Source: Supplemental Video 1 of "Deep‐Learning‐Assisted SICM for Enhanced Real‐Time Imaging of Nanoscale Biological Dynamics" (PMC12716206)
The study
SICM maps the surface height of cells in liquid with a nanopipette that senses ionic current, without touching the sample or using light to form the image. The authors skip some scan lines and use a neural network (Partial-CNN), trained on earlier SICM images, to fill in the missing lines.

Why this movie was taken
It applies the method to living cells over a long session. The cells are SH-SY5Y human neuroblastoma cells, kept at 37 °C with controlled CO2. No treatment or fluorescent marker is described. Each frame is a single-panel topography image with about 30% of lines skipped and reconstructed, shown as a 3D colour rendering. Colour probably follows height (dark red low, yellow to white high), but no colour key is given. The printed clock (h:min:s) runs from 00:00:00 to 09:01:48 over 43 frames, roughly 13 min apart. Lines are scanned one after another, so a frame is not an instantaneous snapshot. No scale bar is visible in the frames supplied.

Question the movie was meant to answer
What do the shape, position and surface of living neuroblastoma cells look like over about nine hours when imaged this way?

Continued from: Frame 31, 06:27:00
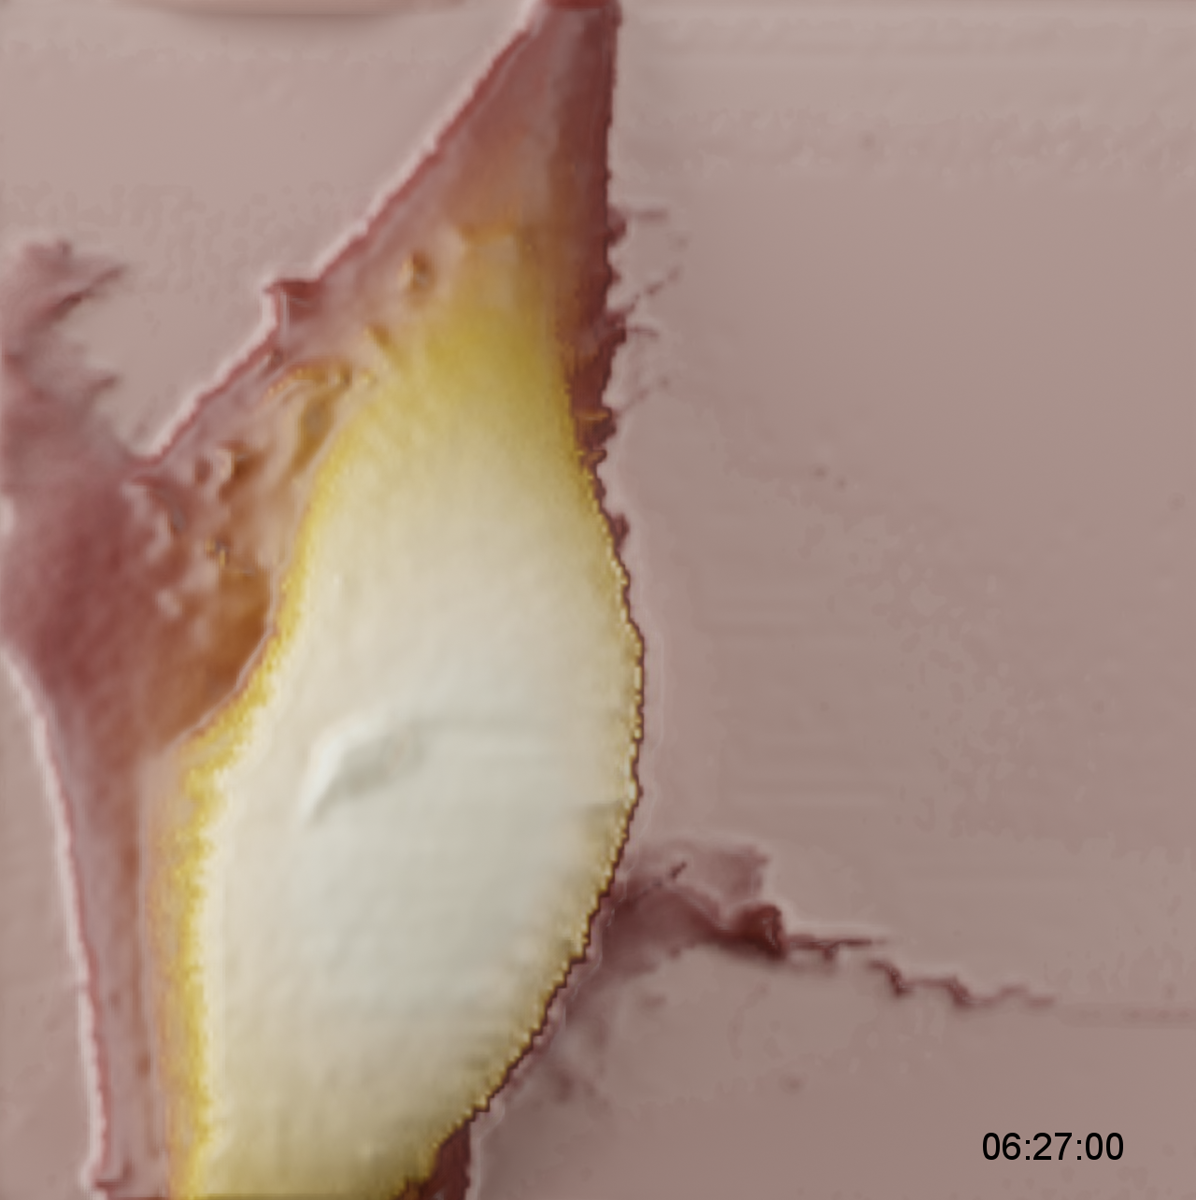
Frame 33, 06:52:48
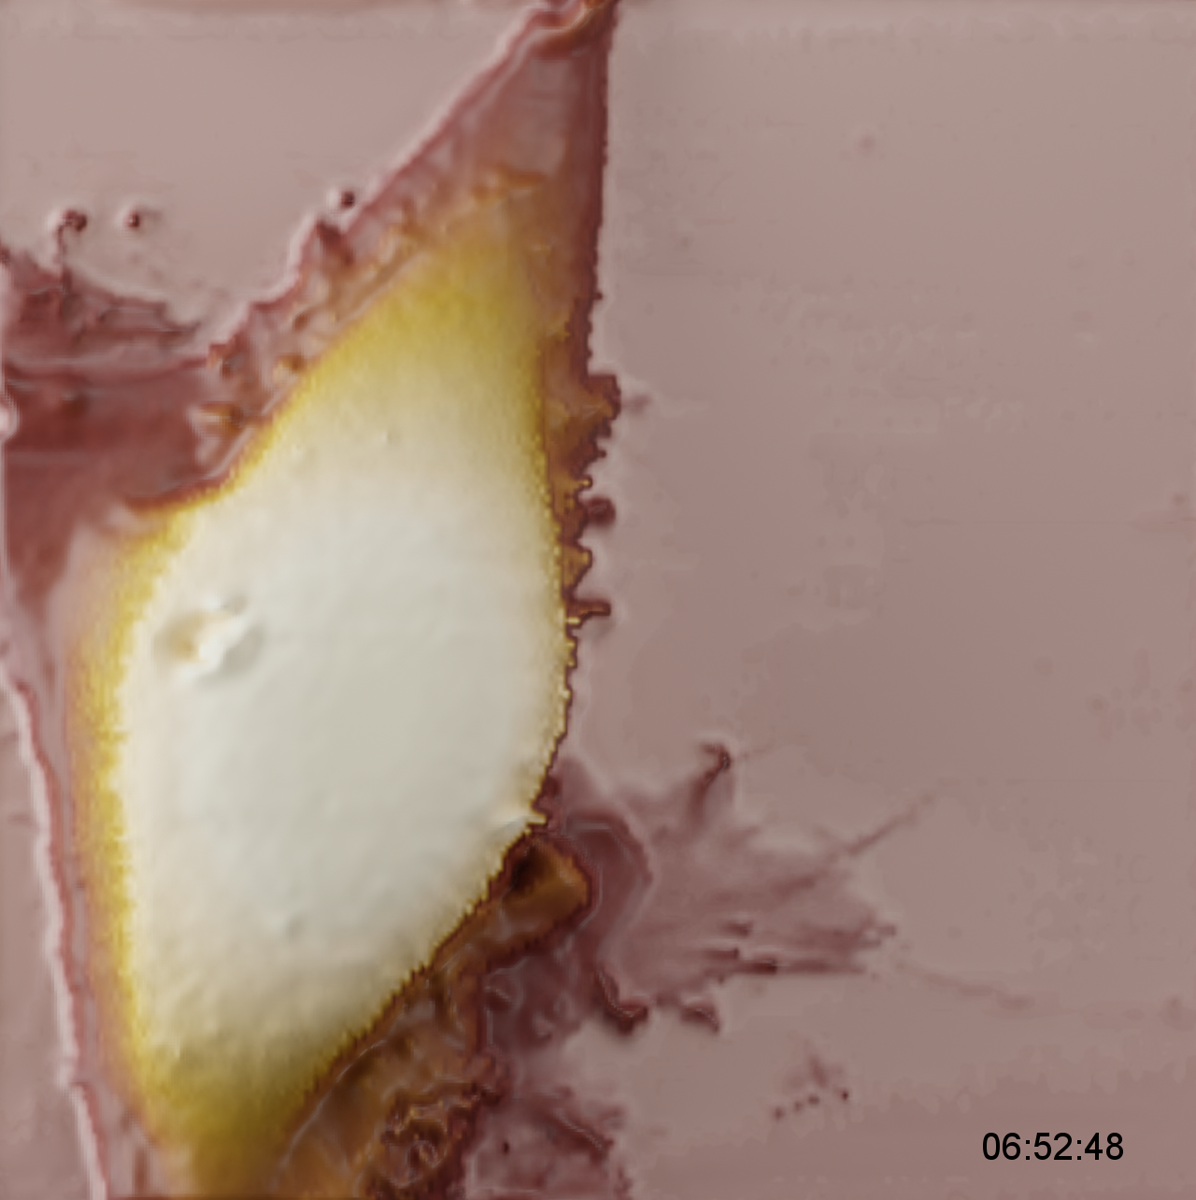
The cell carries on with its turn, moving its thick body onto the low sheet, but it is also building a strong competing front on the opposite flank. The body has covered much of the ruffled membrane between it and the sheet, while its trailing flank drew back and left short spikes, probably retraction fibres. The stalk's far end stayed in place, so this is not drift. Actomyosin contraction could drive the shift.

On the trailing side, the crumpled lamella widened along the strand by 06:39, then opened into a broad, spiky fan that reaches well beyond that path, probably by actin-driven spreading. Adhesions along the strand may have seeded it. A thicker, folded membrane has also emerged below the narrowing body; it may be ruffling of this cell or another cell underneath. My earlier picture of the sheet alone leading was too simple.

The slanting fold has curled into a rimmed pit that travels with the body. It resembles a circular ruffle or macropinocytic cup, but height cannot show uptake.

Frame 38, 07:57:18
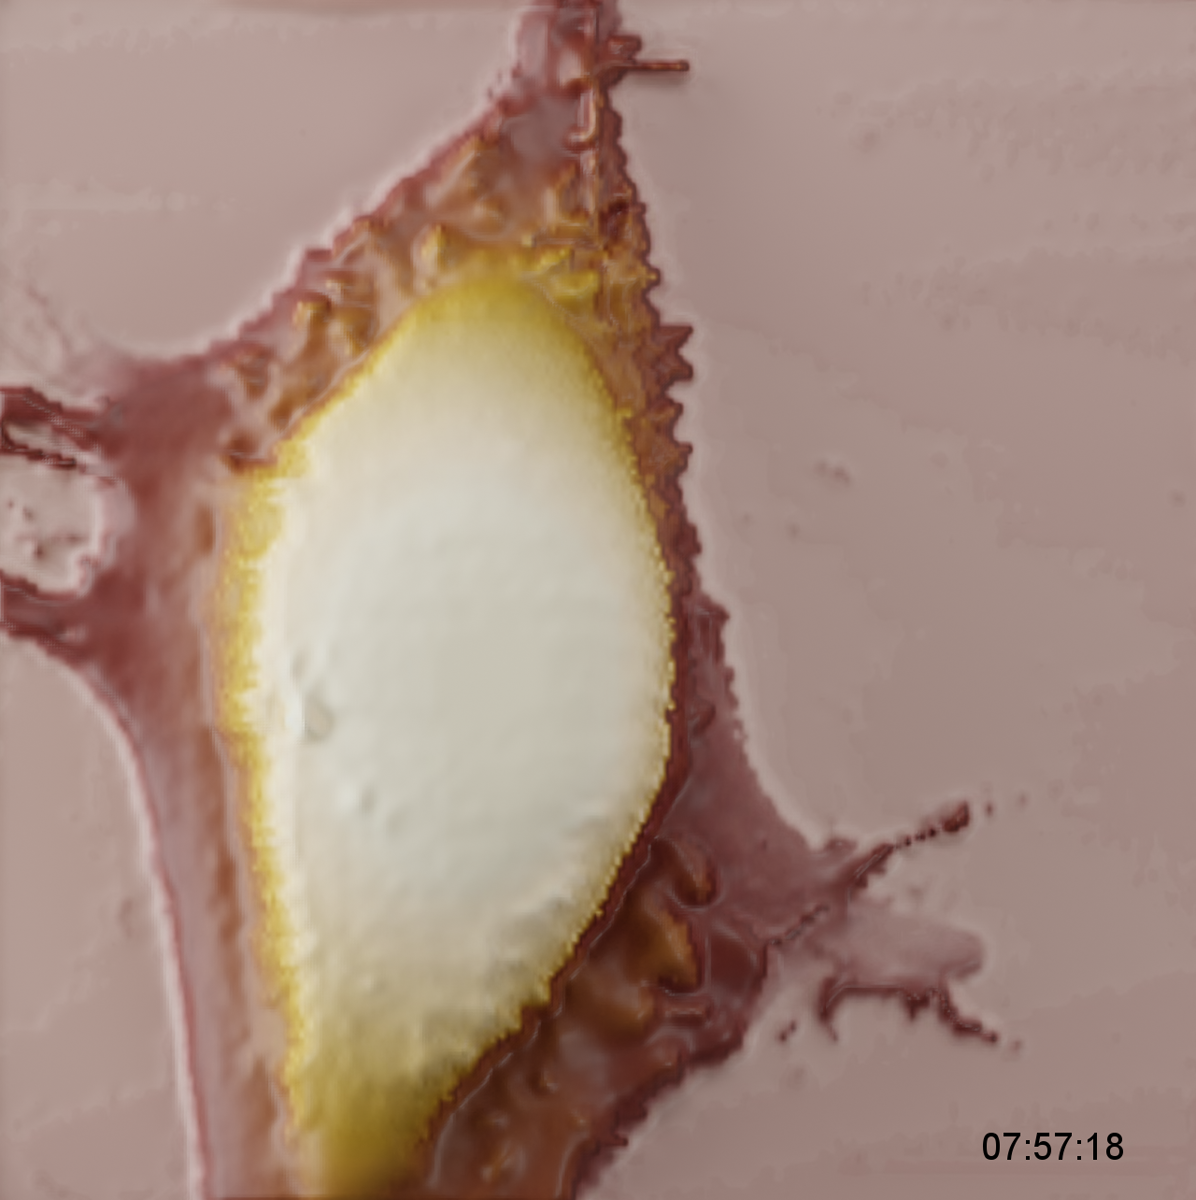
The cell has abandoned its turn toward the low sheet and is swinging its body toward the competing front, while the stalk's far end stays nearly fixed. The body changed little until about 07:31, then its flank drew off the sheet and its opposite side advanced. Actin-driven spreading at the front, with actomyosin shifting the nucleus and cytoplasm, would fit.

That front advances in cycles: its fan lengthened, shrank to a stub by 07:18, regrew, then split into thin arms, yet its base broadened behind concave edges. New adhesions there may hold ground as the tips fail. The sheet cycles too, although the body is leaving it. Its margin farther from the stalk was lost by 07:31 and its remaining arm frayed to ragged threads by 07:44. In the last 13 minutes it pushed out two fresh arms around a bare window, so protrusion has restarted there.

As thick cytoplasm withdrew from the stalk, the smooth membrane there became crowded with folds and its margin jagged, from surplus membrane, active ruffling or both.

The rimmed pit persisted for about 40 minutes before flattening to a crease and small bumps. Circular ruffles in other cells disappear within 5 to 30 minutes (PMC11507850), making my macropinocytic-cup suggestion less likely than a slow fold.

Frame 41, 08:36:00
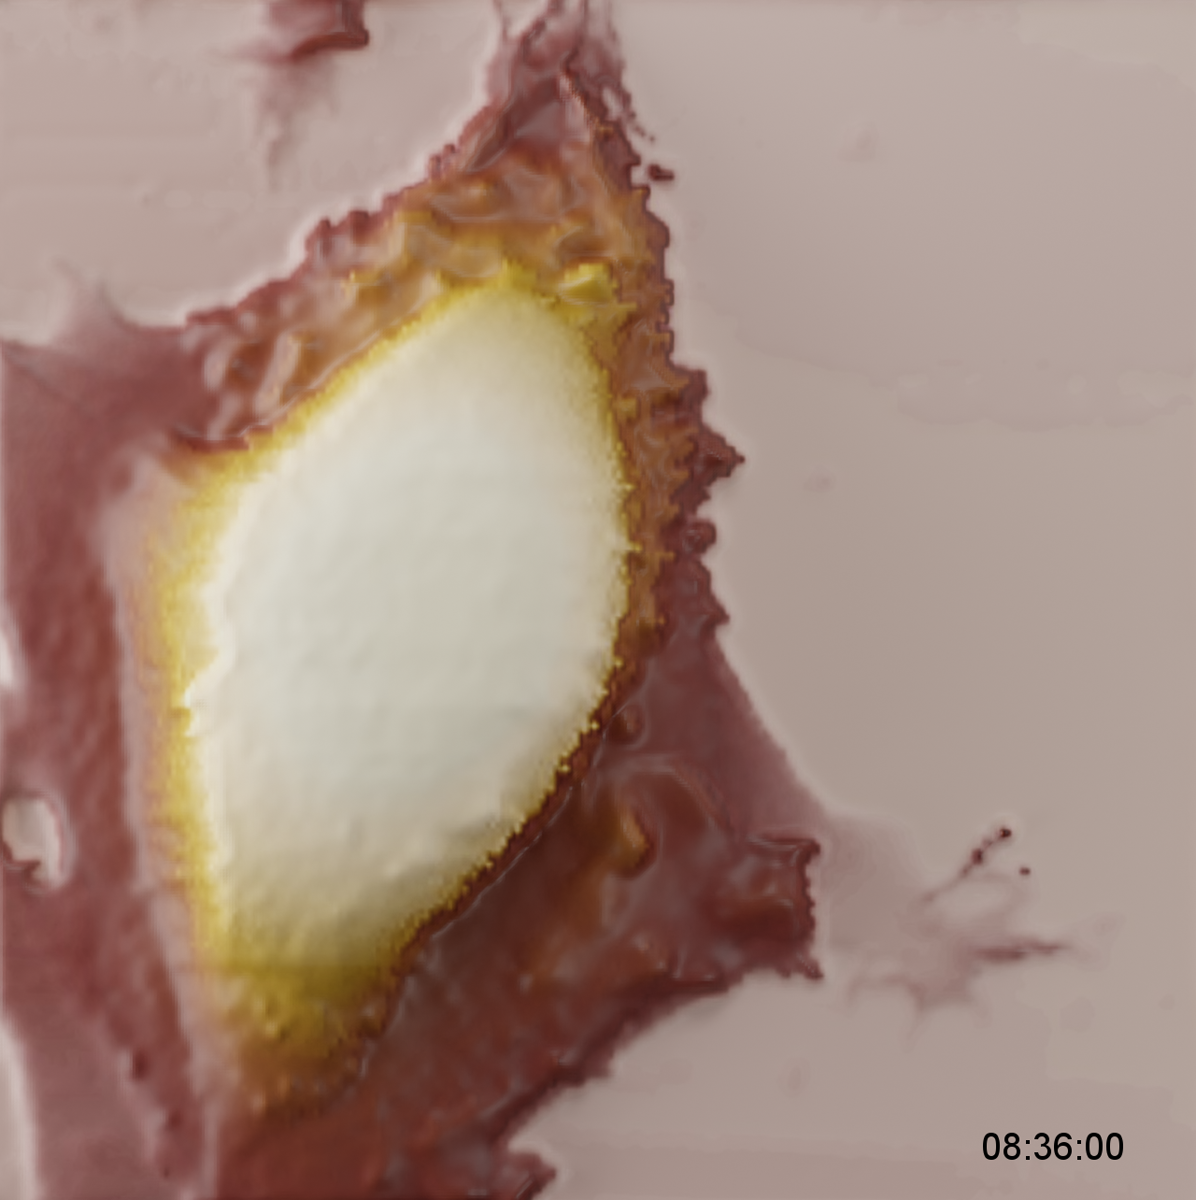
The cell has revived the low sheet, and its body is moving back onto that side, so the swing toward the competing front did not last. The sheet first failed again: by 08:10 both arms had collapsed to a spiky stub and beaded threads, probably retraction fibres. By 08:23 the arm nearer the stalk had regrown along its old path. A second, fainter patch had formed around the farther beaded thread, well away from where the other arm had been. Membrane then spread between them, leaving a small hole. Remaining adhesions or membrane threads may have guided actin protrusion there, but only one arm retraced its course.

The body first edged toward the competing front, then reversed, mostly in the last 13 minutes, as its far end shortened into lower membrane. The front's thick base meanwhile pushed outward while its thin fan kept remodelling. Opposite margins are thus spreading at once, so this is not drift; actomyosin probably shifts the nucleus and cytoplasm between them, with no stable polarity.

The stalk's end still holds. A low patch has appeared beside it, perhaps another cell's process.

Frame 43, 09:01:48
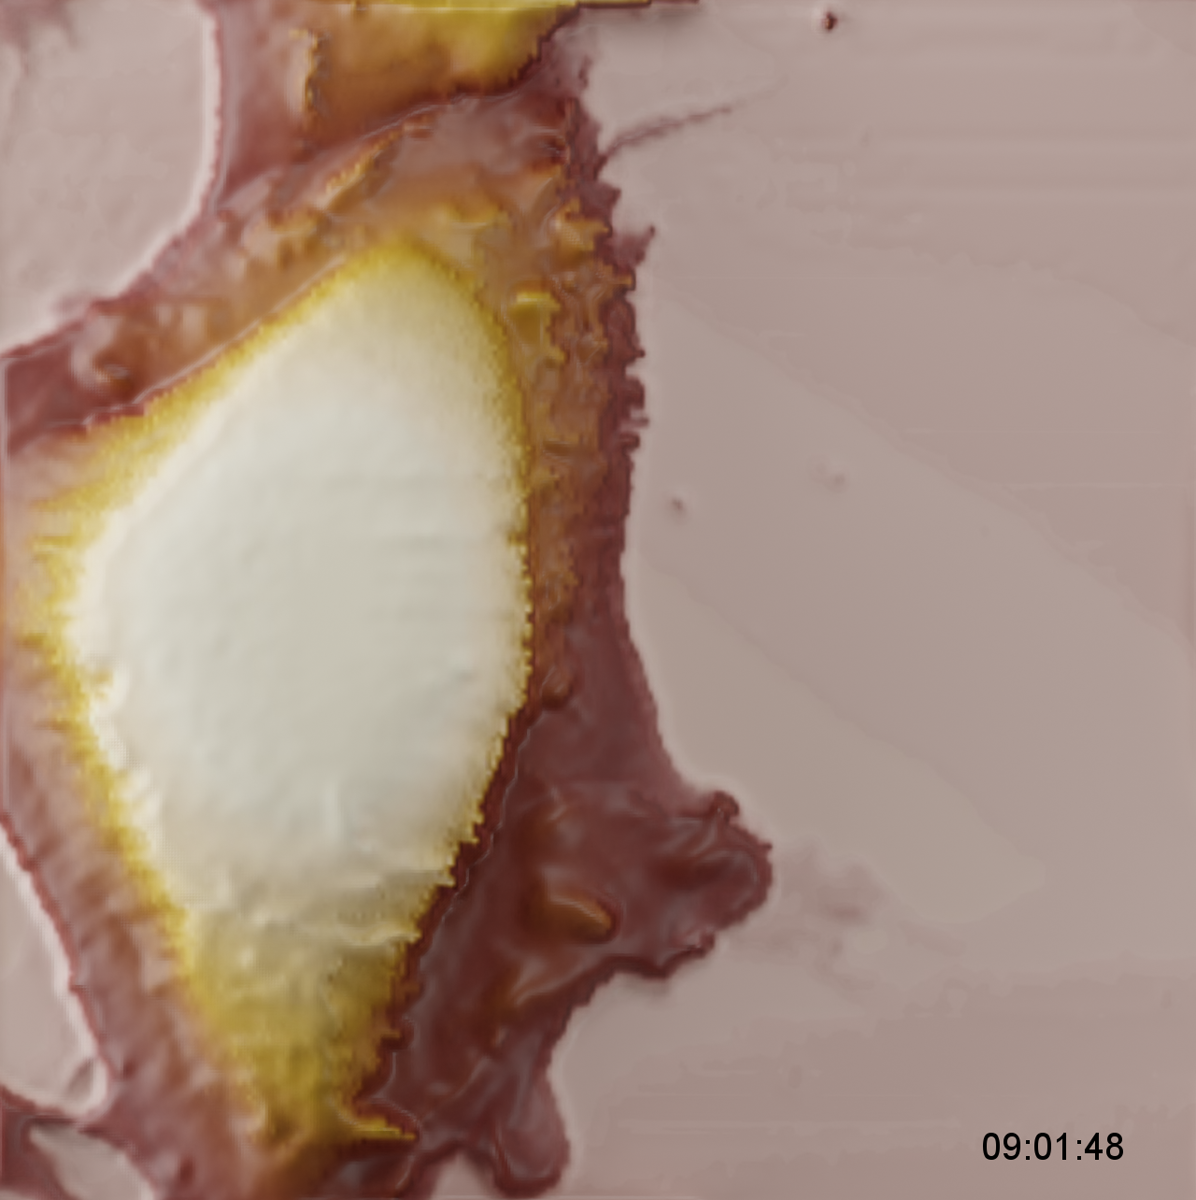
The cell ends the session with its body on the revived low sheet and gives up ground on the competing front, so the two-sided spreading I described did not last. The thick body and the folded membrane beside it have shifted onto the sheet by about 8% of the field, while the opposite margin has drawn inward. That front's thin fan has shrunk to a faint smear. Small marks on the nearby substrate have barely moved, so this is not drift. Actomyosin contraction on the withdrawing side, with adhesion and actin protrusion in the sheet, would fit, though the sheet itself has lost ground around an enlarged bare area. The 08:48 picture repeats the 08:36 one under a new clock, so these changes happened somewhere within 26 minutes and their order is unknown. After so many reversals, one new view cannot show that the cell has settled on a direction.

At the stalk's end, a tall, ragged-edged mass now lies against the cell along a curved furrow. It strengthens the suggestion that the low patch belonged to another cell, which has probably arrived and made contact, though height cannot show junctions. A thin spike beside it could be a filopodium or retraction fibre. After nine hours, the cell is still motile and remodelling its edges.

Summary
SH-SY5Y cells crawl by extending thin membrane, holding it at adhesions and pulling their thick bodies after it. From other work, actin drives protrusion and actomyosin drives contraction; here only height was recorded.

From 00:00 to 01:04, finger-like probing gave way to flank-to-flank contact, while one cell drew out a taut process. By 01:17 the furrow between cells was splitting. The process lost its outer span by 01:30, and the cleft widened until 01:56. The neighbour surged back over it by 02:09, and the cells formed a narrower mass by 02:47.

Between 03:39 and 04:30, low margins frayed and the mass gathered into a tall dome, possibly more than one cell. By 05:22 it had become a teardrop, and by 05:48 it was hauling its body away from a thin stalk. After about 06:01, the body shifted repeatedly between the low sheet and an opposite front, ending toward the sheet at 09:01 with a probable newcomer alongside.

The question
The movie answers this partly. Over nine hours the cells kept no fixed shape or position: spread, polarised bodies (00:00) became packed neighbours (01:30, 02:47), a dome (04:30), a stalked teardrop (05:48) and an angular body with a low skirt (09:01). Substrate marks that could be followed in early, middle and late stretches moved by only about 1% of the field or less, so this was real cell movement. The upper membrane ranged from smooth to bumpy, ruffled or folded, sometimes changing within 13 minutes.

Cell identity through the 02:47–04:30 crowding, junctions and absolute heights remain unresolved. Faster events fall between frames, skipped lines may bead thin strands, and a shifting height scale may mimic thickening. The 08:48 picture repeats the 08:36 one, so the last changes are timed only to within 26 minutes. Continued motility argues against gross damage, but health was not tested.

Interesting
1. Lost protrusions regrew from nearly the same places: the outward process by 05:22, a lamella on that flank at 06:27, and the sheet's arm nearer the stalk, which frayed and returned at 07:57 and again at 08:23. Not every one retraced its course: at 08:23 the sheet's second patch formed around a beaded thread rather than where the earlier arm had been. Residual adhesions or membrane threads may guide regrowth. The recurrence is fairly certain, the cause is not. Image paxillin and a membrane marker alongside SICM, then remove the tracks by laser.

2. The body switched direction repeatedly after 06:01 while the stalk's far end held for most of that time. Opposing fronts may compete for contractility or membrane, without stable polarity. In neutrophils, protrusion raises membrane tension, which suppresses protrusion elsewhere (PMC4900667); here both margins sometimes spread at once, so any such inhibition would be weak. The reversals are clear; competition is a guess. Follow Rac activity and myosin, and activate Rac locally on one side.

3. The taut process may have pulled on the cells it crossed: the central cell's end rose to a peak joined to it at 01:17, and had dropped back by 01:30, in the same interval that the outer span vanished, so which came first is unknown. This could be mechanical coupling through a neurite-like tether. Confidence is low to moderate, because myosin retraction or height scaling could look similar. Cut such processes by laser and measure recoil, with and without blebbistatin.

